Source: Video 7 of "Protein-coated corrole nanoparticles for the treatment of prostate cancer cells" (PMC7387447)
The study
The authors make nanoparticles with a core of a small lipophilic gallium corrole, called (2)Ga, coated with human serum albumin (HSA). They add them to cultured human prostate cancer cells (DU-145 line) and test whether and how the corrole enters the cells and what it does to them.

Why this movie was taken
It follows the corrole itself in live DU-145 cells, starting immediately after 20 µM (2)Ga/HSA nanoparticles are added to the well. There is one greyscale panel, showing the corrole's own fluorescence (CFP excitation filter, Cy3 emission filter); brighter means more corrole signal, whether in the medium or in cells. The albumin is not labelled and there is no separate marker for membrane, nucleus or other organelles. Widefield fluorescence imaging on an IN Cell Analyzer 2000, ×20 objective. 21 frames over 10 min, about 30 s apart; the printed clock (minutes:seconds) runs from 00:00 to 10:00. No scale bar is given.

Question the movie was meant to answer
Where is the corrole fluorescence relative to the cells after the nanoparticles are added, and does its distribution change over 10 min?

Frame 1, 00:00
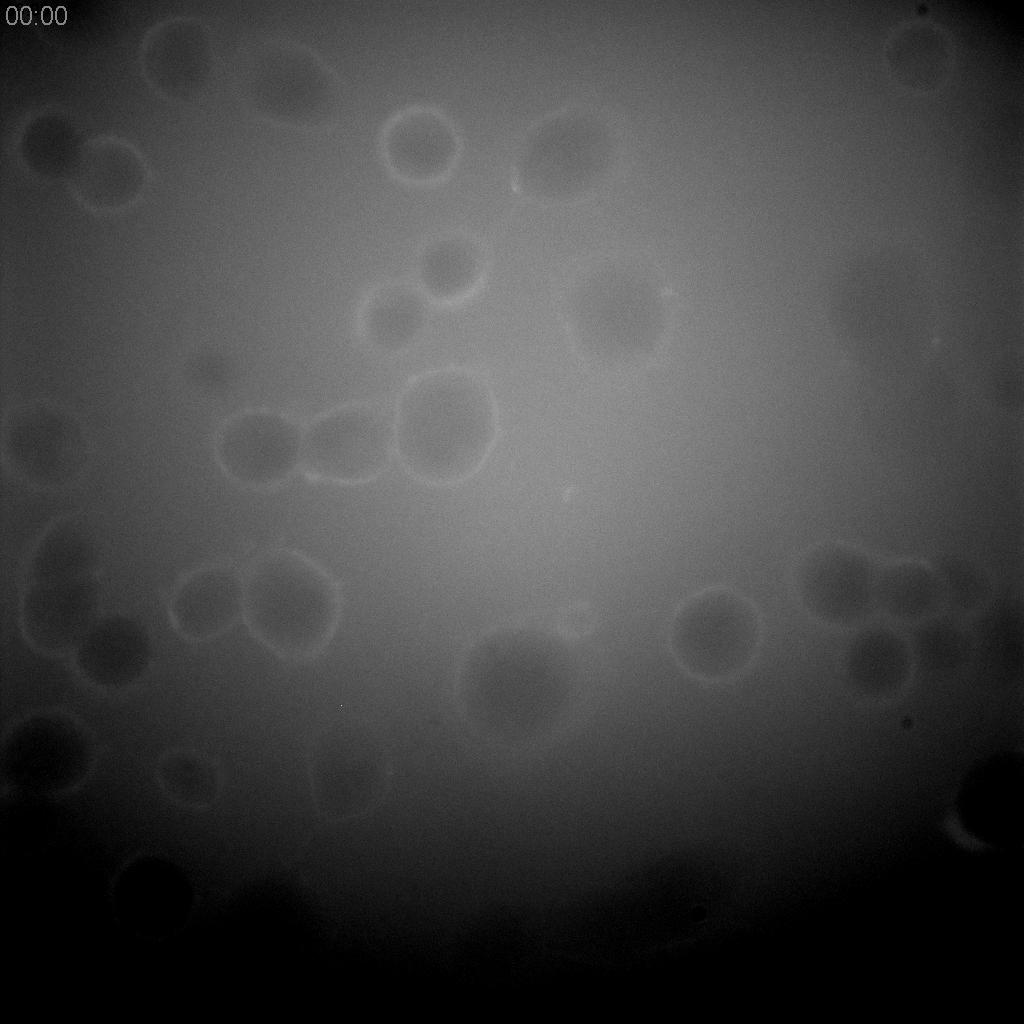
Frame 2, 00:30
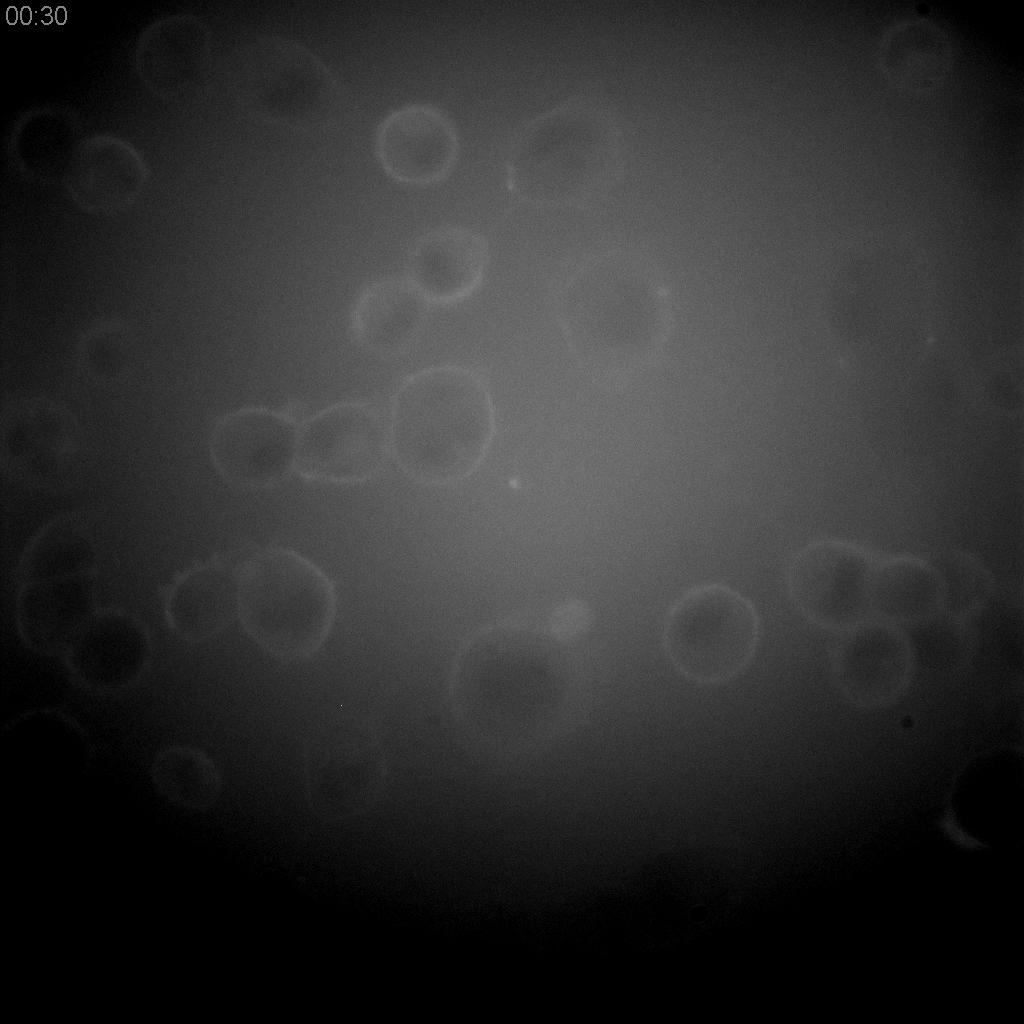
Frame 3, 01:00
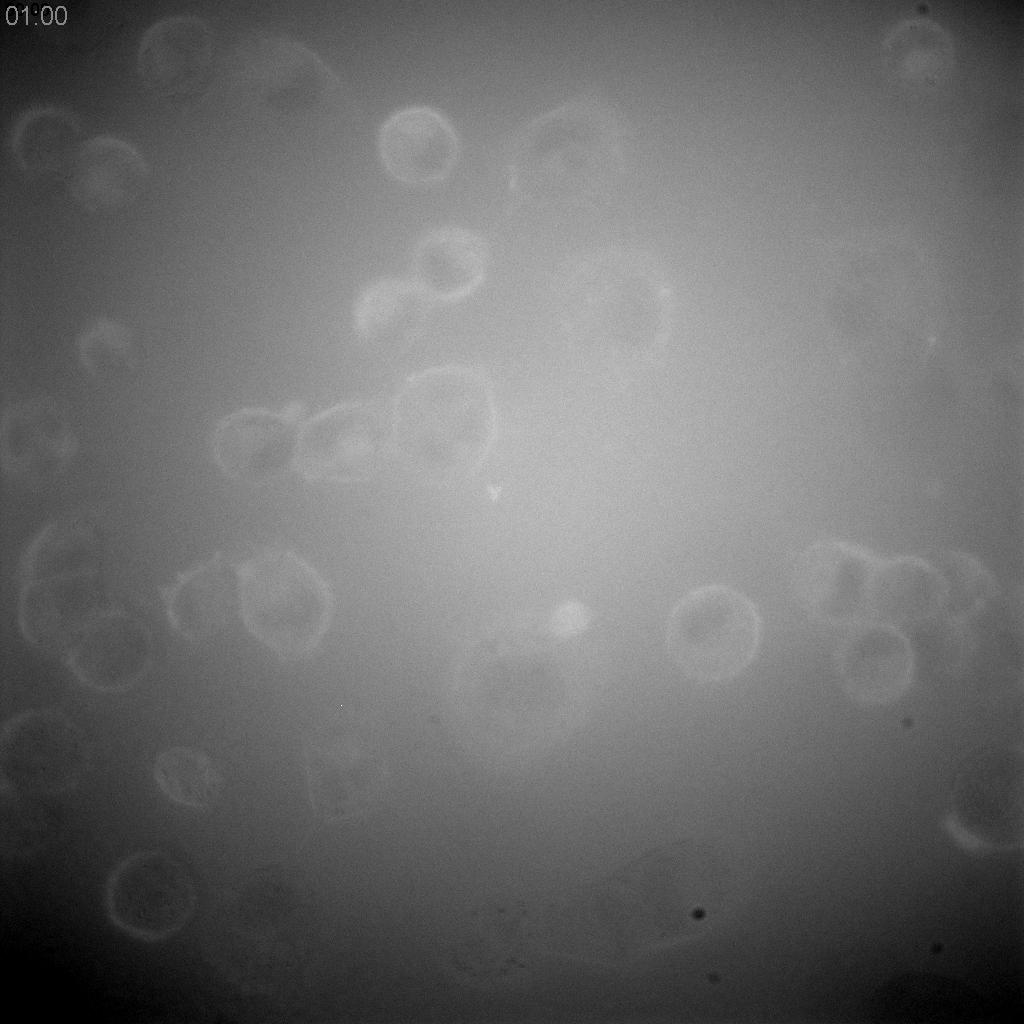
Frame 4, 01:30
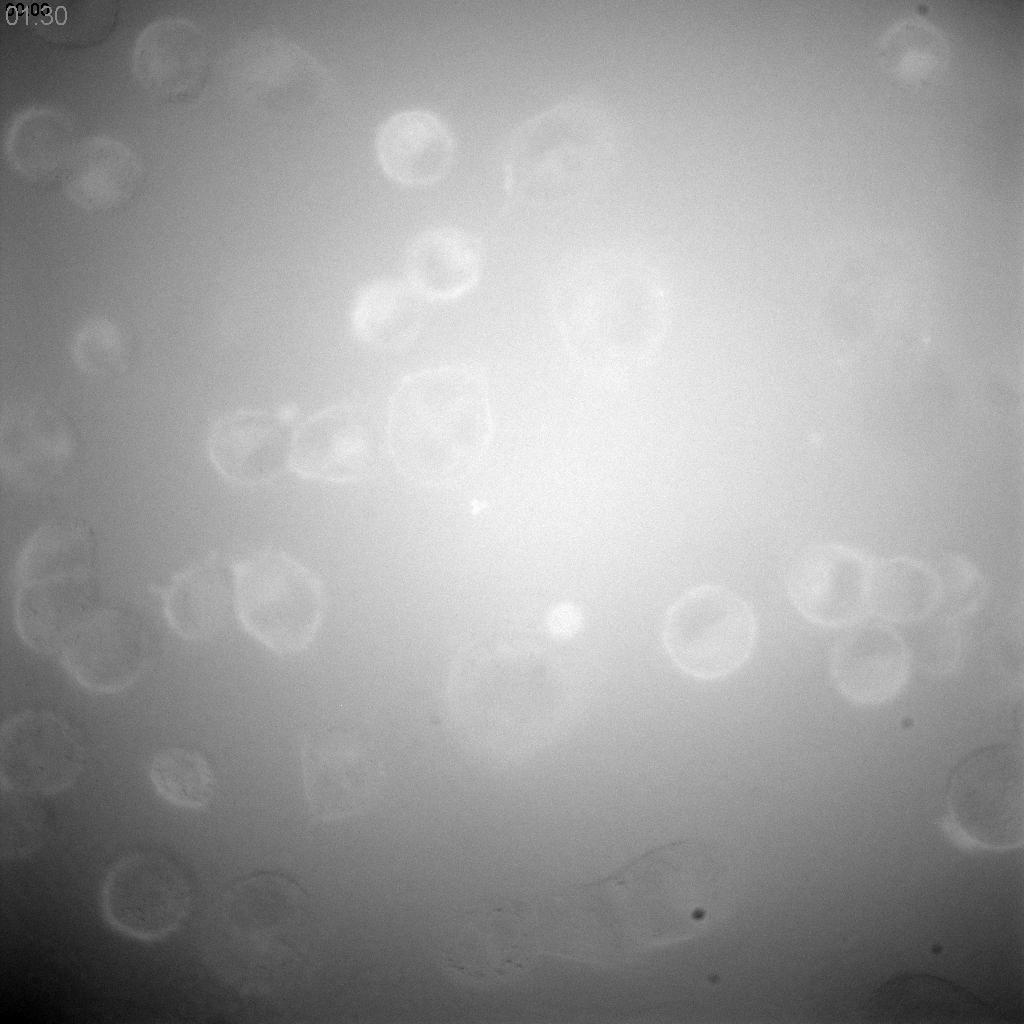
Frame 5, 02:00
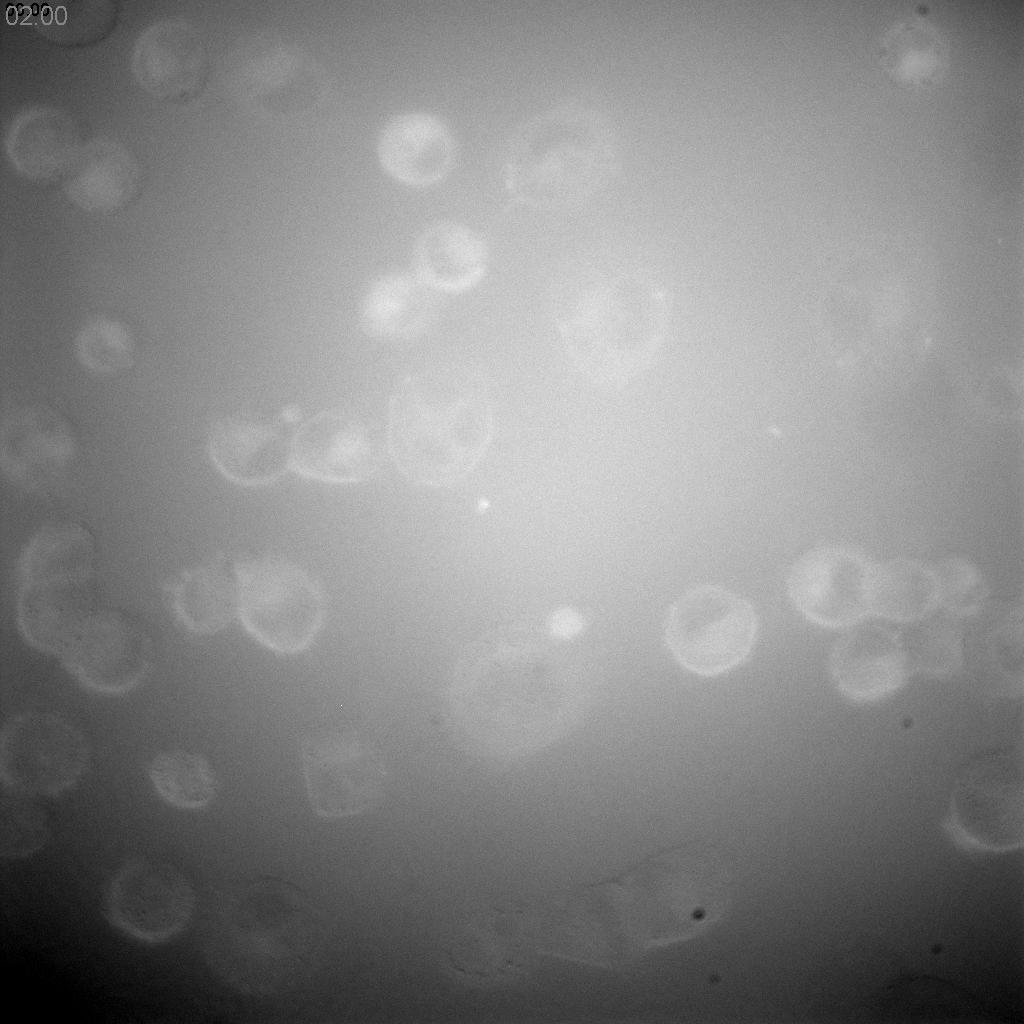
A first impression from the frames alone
Spread cells retract as corrole enters, possibly driven by imaging light acting on a photosensitiser. Seen: broad thin margins and a thread draw in mainly over the first five minutes, and the cells end as smooth compact outlines that do not spread again. Established: gallium corroles can generate reactive oxygen under visible light, and blue light was delivered about every 30 s to excite the corrole. Inference: rounding could come from corrole plus light (oxidised membranes, calcium entry, contraction), rather than from corrole alone. The notes consider calcium but not phototoxicity. Unrelated detachment, cooling or handling during addition is also possible.

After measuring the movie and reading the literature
Cells pull in as the corrole drug enters
All 13 tracked prostate cancer cells lost outline area over about five minutes as a fluorescent corrole drug was taken up, but these movies cannot show whether the blue imaging light contributes.

The needed test is absent: no movie or figure I opened compares the same corrole dose with and without the 430 nm light while giving a usable cell outline. The light part of the finding is therefore untested, and the rest is narrower than written.

The pulling-in is seen. After correcting for uneven illumination, spread cells at 00:00-02:00 have wide pale margins, and one has a fine thread; by about 05:00 these are gone. Outline area fell in 13 of 13 tracked cells by mid-movie. Five of six spread cells stayed at 0.72 or below; the sixth returned to 0.90. But compact cells shrank as much (mean loss about 0.31, against 0.33 in spread cells), and two partly re-expanded. So this is not special to spread cells, and part may be optical, because cells change from bright rims to filled discs.

In a second uptake movie at half the dose and with the same light, 5 of 5 tracked cells ended at 0.62-0.78, later than here, and filled later too. By eye, contraction accompanies corrole entry; I did not correlate the two cell by cell. Corrole alone and corrole plus light both predict this.

The calcium movies give mixed, rough evidence. At 20 µM without 430 nm light, calcium jumps, corners are lost and blebs form, but saturation prevents area measurement and 490 nm light was still used. At about 2 µM with 430 nm light, 4 of 7 contours lost 15-27% while many angular cells kept their shape; threshold areas in three cells there did not fall. With albumin and no 430 nm light, 1 of 7 cells rounded. Albumin with 430 nm light showed no gross change by eye. Within the main movie, loss did not follow local brightness (n=12, Spearman 0.25, p=0.43). In Fig 5a, elongated cells remained elongated after ten minutes at 20 µM on a confocal.

The source paper already reports blebbing and death within minutes and stronger, faster effects on excitation. It prints this movie as Fig 5b and plots only central fluorescence. In the passages read it does not mention retraction. Among papers opened, PMC7563359 shows myosin light chain phosphorylation five minutes after photodynamic treatment in other cells.

My reading, at about 45%, is that corrole entry and membrane injury drive the contraction. Corrole plus light is about 30%, handling 15%, and an optical change alone 10%. The same dose imaged in dim red light at zero and ten minutes would decide.

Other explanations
1. Light plus corrole is the main driver (about 30%). For: the paper says photoexcitation makes 2 µM match 20 µM for calcium and speeds ROS to under 3 min; in MOESM25 (about 2 µM plus CFP light) 4 of 7 contours lose 15-27%, against 1 of 7 losing more than 10% in HSA without CFP light (contours approximate, and 2 µM without CFP light was not opened as a movie). Against: many angular cells in MOESM25 keep their shape by eye although calcium is high by 01:00; in the main movie loss does not follow local illumination (n=12, Spearman 0.25, p=0.43, range 0.57-0.99), a weak test that cannot exclude it.
2. Handling, cooling, weak adhesion or medium change (about 15%). For: most cells are already round at 00:00; 1 of 7 tracked cells rounds in HSA alone (0.70 by edge, 0.81 by threshold). Against: 5 of the other 6 are at 0.96-1.02 and one at 1.09. Threshold areas are less clean: three compact control cells read 0.80-0.89.
3. Focus or contrast change alone (about 10%). For: compact cells lose as much area as spread ones, and two partly recover. Against: loss of thread, corners and margins is visible directly.
4. Light alone: unlikely. HSA plus CFP light shows no gross change over 15 min by eye, though CellROX marks outlines poorly.

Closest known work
Nearest opened: PMC7387447 (source) - same cells, corrole and light; reports calcium, ROS, blebbing and photo-acceleration. Left as new: only the measured area loss, and that it affects compact cells too.
PMC6381154 (opened by keyword passages): earlier (2)Ga/albumin NP paper, DU-145, uptake over hours to days in the dark; nothing on minute-scale shape in the passages read.
PMC7563359 (opened by keyword passages): talaporfin PDT raises myosin light chain phosphorylation at 5, 15 and 30 min through RhoA/ROCK; different dye and setting.
PMC8718804 (opened by keyword passages): blue-light imaging changes PC3 motility over 12-24 h, no sensitiser.
PMC2939899 (search abstract only, not opened): chlorin photosensitisers with red light cause necrosis of tumour cells within the first minutes by lipid photodamage and permeabilisation.

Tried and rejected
Area loss versus local illumination: no relation, weak test. Half-loss time versus illumination: Spearman 0.38, p=0.22, also none. Spread versus compact as a contrast: fails, mean losses about 0.33 and 0.31. Edge tracking in MOESM14: rejected, saturation inflates areas. In MOESM25 it is approximate: several contours cut across the cell, and threshold areas there did not fall in three cells from frame 3 to 21. Threshold and edge areas disagree in control compact cells (0.80-0.89 versus 0.98-1.02). Not opened: MOESM13, 16, 18, 28, 30 and others (five-movie limit).

